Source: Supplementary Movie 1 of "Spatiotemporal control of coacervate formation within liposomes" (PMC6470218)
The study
The authors use a microfluidic chip to make cell-sized lipid vesicles (liposomes), cell-free, and use them as small containers for studying liquid-liquid phase separation of charged molecules. One component is enclosed in the liposome; another is supplied from outside and can enter through α-hemolysin protein pores in the membrane.

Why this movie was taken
It follows one liposome in the poly-L-lysine (pLL, positively charged)/ATP (negatively charged) system. The liposome encloses pLL, partly FITC-labelled (green), and the ATP-degrading enzyme apyrase. The DOPC membrane carries rhodamine-labelled lipid (red). ATP is not shown in a colour of its own. An ATP-containing solution was gently added to the well after the liposomes had settled at the bottom. Single panel, red and green overlaid, wide-field fluorescence, so out-of-focus light contributes. The printed clock runs from 0 to 596 s over 150 frames, about 4 s apart. Scale bar 5 µm.

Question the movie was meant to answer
Does the distribution of pLL inside the liposome change over time with ATP supplied outside, and if so, when, where and how?

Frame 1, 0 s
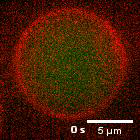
The liposome is a cell-free container about 12 µm across, holding two macromolecules in one aqueous lumen: poly-L-lysine, a polycation reported here by its FITC-labelled fraction, and apyrase, which hydrolyses ATP. Its DOPC bilayer, marked by rhodamine lipid, should hold both in and would by itself block charged ATP. In this system α-hemolysin provides the way in, since its pore, known to narrow to about 1.4 nm, passes small solutes such as ATP but not folded enzymes.

ATP carries up to four negative charges and can bridge lysine chains. Above a threshold concentration, the two should separate into a polymer-rich liquid, a coacervate. Apyrase opposes this by cutting ATP to ADP and AMP, which bind pLL more weakly. The experiment therefore probes a race between ATP entry and its breakdown, with pLL distribution as the readout.

At clock 0 the pLL is still in one dissolved phase: FITC signal fills the lumen diffusely, with no distinct droplet and no build-up along the membrane. Its gentle rise toward the centre probably reflects the deeper lumen there in wide-field. The rhodamine lipid forms a continuous, round boundary, so the container looks intact. Internal ATP is probably still below threshold, though the frame cannot show whether any has entered.

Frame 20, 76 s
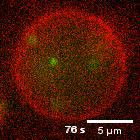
The pLL is beginning to separate from solution, so ATP is probably now entering through the pores faster than apyrase can destroy it. The FITC signal stays diffuse through about 40 s. A first compact focus appears at 48 s, about 1.5 µm inside the membrane; by 56-60 s about three faint foci lie in the lumen, and by 76 s one is clearly brightest, with several dimmer, blurrier ones that are probably out of focus. This lag followed by condensation within seconds fits a threshold being crossed: ATP bridges enough lysine chains for small pLL-rich domains to nucleate.

The foci lie both deep in the lumen and near the membrane, which suggests nucleation at several sites with no clear preference for the bilayer. Their positions shift between views, as expected for small bodies diffusing freely. The surrounding lumen hardly dims until about 40 s, then loses roughly a third of its FITC signal by 76 s. A fall that begins with the foci fits pLL leaving the dilute phase better than steady bleaching. The rhodamine-marked membrane keeps its size and continuity, arguing against shrinkage or rupture as the cause. Whether the foci are liquid coacervates or solid aggregates is still open; fusion and rounding would favour liquid.

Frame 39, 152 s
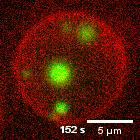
The pLL is coarsening from many small domains into a few large ones, which now makes a liquid coacervate the likelier reading. About half a dozen small foci are present by 100 s. They look broader and blurrier at 112 s, and by 128 s one bright, round body about 2 µm across dominates, with only a few smaller companions. Coalescence of colliding droplets probably drives most of this, with growth from dissolved pLL and some Ostwald ripening adding to it; part of the brightening between 116 and 128 s is the main droplet coming into focus. No merger is caught directly, and rounding alone does not exclude a gel.

The lumen has lost almost two thirds of its initial diffuse FITC signal by 152 s, while the signal summed over the whole liposome falls only slightly, so redistribution, more than bleaching, explains the dimming. ATP supply probably still outpaces apyrase, since the droplets persist, though neither is measured here. The main droplet drifts micrometres within 12 s, so it is not anchored to the bilayer. A smaller one has stayed near the membrane since about 100 s, beside a rhodamine-rich spot, possibly a lipid lump, though the overlap could be projection. The liposome keeps its size.

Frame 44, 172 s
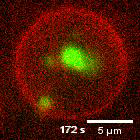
The two largest pLL-rich droplets are coming together, the kind of encounter that would drive coarsening by coalescence. The second droplet, near the far membrane at 156 s, blurs as it probably leaves the focal plane, drifts inward, and by 168 s lies beside the main one. At 172 s they form a single elongated signal, bright at one end and fading at the other. This could be contact or early fusion, but the dim end is out of focus, so one droplet may simply lie above the other. If they are liquid and touching, surface tension should round them into one larger droplet.

The main droplet jumps almost 2 µm in the last 4 s, after steps of only about 0.7-1.1 µm. Brownian motion of a 2 µm sphere in water would give about 1.9 µm as the typical step, so the shorter steps suggest extra drag, from the enclosing membrane or from a lumen more viscous than water. The smaller droplet instead stays near the membrane and its rhodamine-rich spot travels with it, making chance projection less likely and attachment to a lipid lump more plausible. The droplets' persistence suggests ATP remains above threshold.

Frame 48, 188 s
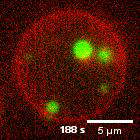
The two largest pLL-rich droplets did not fuse; they passed close to each other and separated, so the elongated signal at 172 s was overlap in projection or a brief contact, not early fusion. The second droplet is a dim blur beside the main one at 176 s and clear of it by 180 s. It sharpens near the membrane at 184 s, probably on returning to focus, and at 188 s lies about 2.4 µm from the main droplet, centre to centre. They probably passed at different depths, though a surface charge barrier could also prevent merging.

The main droplet, about 2 µm across, is now sharply round, as surface tension would make a liquid, but fusion remains unseen. Three smaller droplets persist, fading in and out as they probably change depth, so coarsening is incomplete. One still stays near the membrane with its rhodamine-rich spot. The lumen remains depleted of pLL, suggesting that ATP still sustains the condensed phase against apyrase.

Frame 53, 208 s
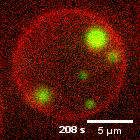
The condensed pLL persists, but coarsening has paused: the two largest droplets meet again and still do not merge. The second droplet lingers near the membrane while the main one wanders toward it. Their signals touch at 200 and 204 s, about 2 µm centre to centre, yet at 208 s they are distinct, roughly 2.8 µm apart. Simple liquid droplets in real contact should usually stay joined, so these probably passed at different depths. A charge barrier, an adsorbed lipid layer or a gel-like surface could also block fusion. More rhodamine signal overlaps the main droplet as it nears the membrane, but out-of-focus bilayer may explain that.

The membrane-associated droplet travels about 1.7 µm along the bilayer, so any attachment is mobile; its rhodamine-rich spot is harder to pick out by 208 s. A small droplet now visible mid-lumen probably drifted into focus rather than nucleating anew, since about five droplets were already present. The lumen stays pLL-poor, with no sign that apyrase is dissolving the condensates.

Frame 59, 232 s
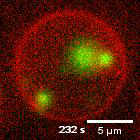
The pLL stays condensed, but the droplets are moving in depth rather than clearly coarsening. The main droplet drifts inward from the membrane and, from 220 s, spreads and dims together, so it has probably left the focal plane rather than swelled or begun dissolving. Over the same period its neighbour sharpens, confirming that the two lie at different depths.

The pair then keeps a projected centre spacing of about 2.2-2.5 µm through 232 s, even as both move inward. That exceeds their combined radii, so lack of real contact explains the absence of fusion without needing a surface barrier. The steady spacing could be chance or shared flow; a lipid tether is a more speculative option.

The third large droplet stays within about 1 µm beside the membrane, next to rhodamine-rich bilayer, consistent with loose attachment. The two smallest droplets fade to haze or vanish, probably by defocus, though dissolution or unseen merging is possible. The lumen shows no clear return of diffuse pLL, so ATP still appears sufficient.

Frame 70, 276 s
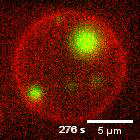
The pLL has probably coarsened further, with the second droplet merging into the main one between 236 and 240 s. At 232 s the second droplet is a distinct bright body beside the defocused main one. At 236 s the two form one elongated blur with centres about 2 µm apart, and by 240 s a single round body remains; no equally bright companion reappears through 276 s, although smaller droplets drift in and out of focus. When the main droplet sharpens at 268 s it is round and about 2.5 µm across, up from roughly 2 µm. Rounding within about 4 s would favour a liquid, but the fusion itself is not seen, and blur and brightness make the growth uncertain.

Small droplets reappear mid-lumen and near the membrane, favouring defocus over dissolution for at least some that faded earlier. The main droplet's recovered brightness likewise rules out sustained dissolution. The membrane-associated droplet blurs and lies almost 2 µm inside the rim at 240-244 s, then sharpens beside its rhodamine-rich patch within about 1 µm of the membrane, so its confinement is loose. The lumen remains pLL-poor, so ATP probably still holds off apyrase.

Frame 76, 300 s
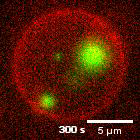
The pLL stays condensed and no further coarsening is visible; the droplets mainly diffuse. The main droplet remains a single round body about 2.5 µm across. It blurs at 288 s and recovers by 296-300 s, so this is probably movement in depth rather than dissolution. No comparably bright companion has returned, which strengthens the inferred merger, still not directly seen.

The membrane-associated droplet slides about 1.6 µm along the bilayer, its rhodamine-rich patch travelling beside it. Its steps of roughly 1 µm or less per 4 s are no longer than those of the larger main droplet, although a smaller free sphere should diffuse faster. That favours loose attachment, probably with drag from the lipid. A small droplet sharpens in the lumen at 280 s and drifts inward by 296 s; at 300 s a small spot and a haze remain, but which is the same droplet is uncertain.

The lumen stays pLL-poor, so apyrase is not visibly reversing condensation.

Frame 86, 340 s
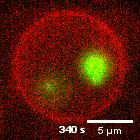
The main pLL-rich droplet is now meeting a small neighbour, possibly the start of another coalescence. The small droplet shows beside it at 328 s, lies clearly separate in the lumen at 332 s, and by 340 s the main droplet has a tapered bulge on that side while no separate spot remains there. Both bodies look sharp, so they probably share a depth, which makes real contact likelier than in the blurred overlap at 172 s. Projection still cannot be excluded; rounding into one body next would support liquid fusion.

The membrane-associated droplet slides about 2 µm along the bilayer by 312 s, then from 320 s a broad haze lies slightly inward. It has probably followed the curved membrane out of focus, though detachment is possible and another defocused droplet may contribute. At 340 s a small focus overlaps this haze, perhaps the droplet seen near the opposite membrane at 332 s.

The lumen shows no general return of diffuse pLL, so ATP probably still sustains condensation against apyrase.

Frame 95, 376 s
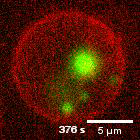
The apparent coalescence at 340 s did not go through: the tapered bulge was a small droplet passing the main one, or touching it only briefly. By 344 s the bulge has swung round to the membrane-facing side of the main droplet, and at 352 s a dim spot lies there, about 2.2 µm from its centre. Bridged liquid droplets would be expected to round up within this time, so slightly different depths are the simplest explanation, though a charged or gel-like surface could also resist fusion.

The main droplet is round and still about 2.5 µm across at 360-368 s, with no measurable growth. At 376 s at least three smaller foci are present, two of them near the membrane, so coarsening remains incomplete; they probably drifted into focus, though fresh nucleation cannot be excluded. The broad haze persists and shifts toward mid-lumen, consistent with a large droplet following the curved bilayer out of focus. Condensation still shows no reversal by apyrase.

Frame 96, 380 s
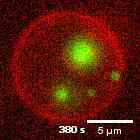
The pLL stays condensed and the droplets keep diffusing, with no merger or new phase change in these 4 s. The main droplet moves about 1.1 µm away from the smaller foci and its edge softens slightly, probably a small change in depth rather than swelling or dissolution. A step of this size is within Brownian motion for a sphere of 2.5 µm in a watery lumen.

The three smaller foci seen at 376 s probably all persist. The brightest apparently moves about 1.5 µm inward from the membrane, so it is not firmly attached, and its signal now overlaps the broad haze. This could be a small droplet passing over the defocused large one, an approach to contact, or the large droplet itself returning to focus. The focus beside the membrane shifts only about 0.5 µm and sharpens, which would fit loose confinement, though one step cannot establish it. The lumen remains pLL-poor, so apyrase is still not visibly reversing condensation.

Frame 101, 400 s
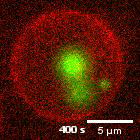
The pLL stays condensed in several droplets, and the two largest signals come closer without a merger being visible. The main droplet blurs at 388-392 s, then is round, bright and still about 2.5 µm across at 396 s, so it probably moved in depth rather than dissolved or grew. At 400 s its signal runs into the broad haze, but their centres remain about 3 µm apart. That spacing probably exceeds their combined radii, so overlapping blur is likelier than a fusing neck.

The small foci are disappearing around the haze, which brightens and tightens as the second large droplet nears focus. The bright compact focus seen over it at 380 s is gone by 384 s, when the smallest focus reaches its edge. A small bright core then lies within the haze at 388-392 s and is lost by 396 s. One or both may have fused with the large droplet, though leaving focus would look the same.

The droplet beside the membrane wanders to almost 2 µm inside the rim by 396 s, which weakens the loose confinement suggested at 380 s, unless it is following the curved bilayer. ATP apparently still outpaces apyrase.

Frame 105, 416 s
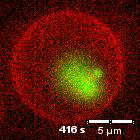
The two largest pLL-rich droplets draw together in projection, but coalescence is not established. By 404 s the broad haze sharpens into a compact, bright droplet about 3 µm from the main one, confirming that it was a defocused condensate. It is almost 2 µm across, whereas the membrane-associated droplet it probably continues was about 1.3 µm when last sharp near 312 s. It has therefore probably grown while out of focus, by taking up small droplets and some dissolved pLL. From 408 s the pair overlaps as one elongated signal with centres about 2 µm apart. It stays elongated through 416 s, sharper and brighter at the end that is probably the second droplet, while the main one appears broad and defocused. Different depths again explain this best. A fluid bridge would be expected to round up within these 8 s, although a viscous or gel-like condensate could relax slowly.

The small droplet stays beside the membrane until 408 s, is lost at 412 s, and a similar one lies beside the pair at 416 s, nearly 3 µm inside the rim. If it is the same droplet, firm attachment to the bilayer near the rim is unlikely. The lumen around the droplets remains pLL-poor, with no visible dissolution by apyrase.

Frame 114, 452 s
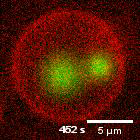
The pLL continues to coarsen: the two largest droplets separate, but the second has probably absorbed a small one. By 424 s the elongated pair has split into the large droplet mid-lumen and a dim, defocused body nearer the membrane with a small bright focus at its edge. At 428 s that body and focus are replaced by one sharp, round droplet about 2 µm across. No separate small focus returns through 452 s, so coalescence is likely, although the focus could be hidden behind the refocused droplet or out of the focal plane. Rounding within about 4 s would favour a liquid.

The remaining two stay distinct, about 2.6-3.6 µm apart until 448 s and about 4 µm by 452 s, which rules out completed fusion at 416 s. Both look blurred and dim at 448-452 s; the membrane rim keeps its contrast, so they have probably moved in depth rather than the whole view losing focus. Early dissolution by apyrase remains possible, but the lumen shows no clear return of diffuse pLL.

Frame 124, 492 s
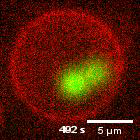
The pLL remains condensed in two large droplets, and apyrase is not dissolving them: the main droplet, dim and spread at 452-464 s, is bright and compact again by 472-484 s. It is still about 2.5 µm across, so its earlier fading was defocus, not loss of polymer, and it has not measurably grown.

The droplets repeatedly approach and part without fusing. Their projected centres lie about 3 µm apart at 460 s, 4 µm at 464 s, under 3 µm at 480 s, over 3 µm at 484 s and about 2.6 µm at 492 s. The second droplet is a faint haze at 480-484 s while the main one is sharp, so they then lay at different depths. At 492 s it brightens as it partly refocuses, which narrows that gap and makes contact more plausible, but two centres remain distinct.

No small foci are visible now, consistent with coarsening to two droplets, although some could be hidden or out of focus. The lumen stays pLL-poor, so ATP probably still exceeds the threshold.

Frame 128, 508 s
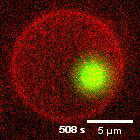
The pLL has very probably coarsened into one droplet, by coalescence of the last two large bodies between 492 and 496 s. Two distinct centres at 492 s give way by 496 s to a single round body lying between them, nearer the larger, where a merged droplet's centre of mass should fall. It stays single and round through 508 s, so one droplet merely hiding the other is unlikely. Its diameter, about 2.8 µm, fits the combined volume of droplets about 2.5 and 2 µm across.

The neck was not caught, but rounding within 4 s is the strongest evidence so far for a liquid coacervate, since surface tension must reshape it that fast; a stiff gel should stay lobed. The merger also argues against a lasting surface barrier, so earlier failed encounters probably reflected different depths.

The droplet then drifts about 1 µm toward the nearby membrane without visibly wetting it. The lumen remains pLL-poor, with no sign of dissolution by apyrase.

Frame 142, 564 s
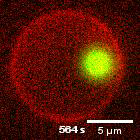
The pLL has settled into a single condensed droplet, the expected endpoint of coarsening because one sphere has less interfacial area than several. It stays alone and round for all 56 s, with no second large body or small focus coming back into view. This makes the merger inferred at 492-496 s firmer still. Its diameter holds near 2.8 µm and the lumen stays pLL-poor, so the droplet and dilute phase look close to balanced. ATP entering from outside probably still matches or exceeds its loss to apyrase, though ATP itself is not measured.

The droplet wanders about 0.4-1.5 µm over 8-12 s but remains on one side of the lumen. That is somewhat less than free diffusion in water predicts (about 2 µm in 8 s), perhaps because nearby bilayer above or below adds drag; weak adhesion is possible. At 564 s it lies about 1 µm inside the rim, edge to edge, without flattening or spreading, so no wetting is visible. Its softer edge around 536 s is probably slight defocus.

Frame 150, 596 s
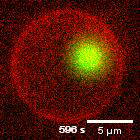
The pLL stays condensed in one droplet to the end, and that droplet leaves the membrane region freely, which weakens the weak adhesion suggested at 564 s. It stays within about 1 µm of the rim until 576 s, then moves roughly 1.7 µm inward and along the membrane by 592 s, drawing out no tether or neck. From 584 s its edge softens into a halo around a still-bright core, probably defocus as it changes depth. Early dissolution by apyrase would also blur it, but the lumen shows no general return of diffuse pLL.

Overall, pLL changes from dissolved throughout the lumen to scattered condensates between about 48 and 76 s, then to a single droplet by 496 s, occupying only about 1.5% of the lumen's volume. The liposome keeps its size, so shrinkage did not concentrate the polymer. Liquid coacervation driven by ATP entry explains this best, although ATP itself was not measured.

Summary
The liposome works as a container in which ATP entry competes with ATP breakdown. Its bilayer holds poly-L-lysine and apyrase inside, and α-hemolysin pores should let in ATP, whose negative charges bridge lysine chains, while apyrase destroys it. At 0 s the pLL is dissolved throughout the lumen. A first small focus appears at 48 s, about three by 56-60 s, and scattered condensates by 76 s, probably as internal ATP crosses a threshold. By 128 s one body about 2 µm across dominates and the lumen is losing its diffuse pLL. The droplets then wander, with probable mergers at 236-240 s and 424-428 s, while many other close encounters end in separation, probably because the droplets lay at different depths. The membrane-associated droplet moves out of focus after 316 s and probably returns by 404 s grown from about 1.3 to almost 2 µm as small droplets vanish. The last two become one round droplet, about 2.8 µm across, between 492 and 496 s. It stays single to 596 s, without visible wetting of the bilayer. The liposome keeps its size, and apyrase never visibly reverses condensation.

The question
Yes: pLL redistributes from the whole lumen into droplets. The movie answers this clearly for when and where. Diffuse signal to about 40 s, first foci at 48-60 s, several droplets in a depleted lumen at 208 s, two large ones at 452 s and one at 596 s show the sequence. The FITC signal summed over the liposome dips during condensation but largely recovers, while the lumen loses over 80% of its diffuse signal, so bleaching is not the main cause. Foci form in the lumen and near the membrane, with no evident preference. How is answered partly. Roundness, and two bodies becoming one between 492 and 496 s with about their combined FITC signal, support liquid coalescence, but no fusion neck was caught. ATP as the cause is inferred, since this movie shows neither ATP nor a control without it or without pores.

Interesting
First, one droplet travelled along the bilayer with a rhodamine-rich spot (about 100-316 s). A lipid lump may have captured it: in octanol-assisted liposome assembly, one on-chip method, about 4% of liposomes keep minute lipid deposits (PMC4735860), though whether that applies here is a guess. The droplet later left the membrane region, and the final one moved freely. Confidence is low to moderate, because projection and channel bleed-through could contribute. Confocal stacks, single-label controls and altered membrane charge would test it.

Second, condensates outlasted enclosed apyrase for over 500 s. In the study's other movies, pLL/ATP coacervates on a surface almost all disappear within about 4 min when apyrase without ATP flows over them, while a droplet in a liposome is still present at 295 min. So apyrase can probably dissolve this material, although flow also dilutes it, and ATP influx probably matches or exceeds hydrolysis here. The enzyme could still be sequestered or weakly active inside, or ATP within droplets protected. An ATP sensor, labelled apyrase, washing out external ATP and varying pore number would separate these.

Third, the final merger rounded within 4 s, which suggests low viscosity relative to surface tension and makes collisions, rather than shape relaxation, the likely limit on coarsening. The droplets typically moved about 1 µm per 4 s, roughly half of free diffusion in water, so wall drag or a viscous lumen probably slowed those collisions. Confidence is moderate, since depth was not resolved. Fast volumetric imaging and FRAP would measure contact, relaxation and any ageing toward a gel.

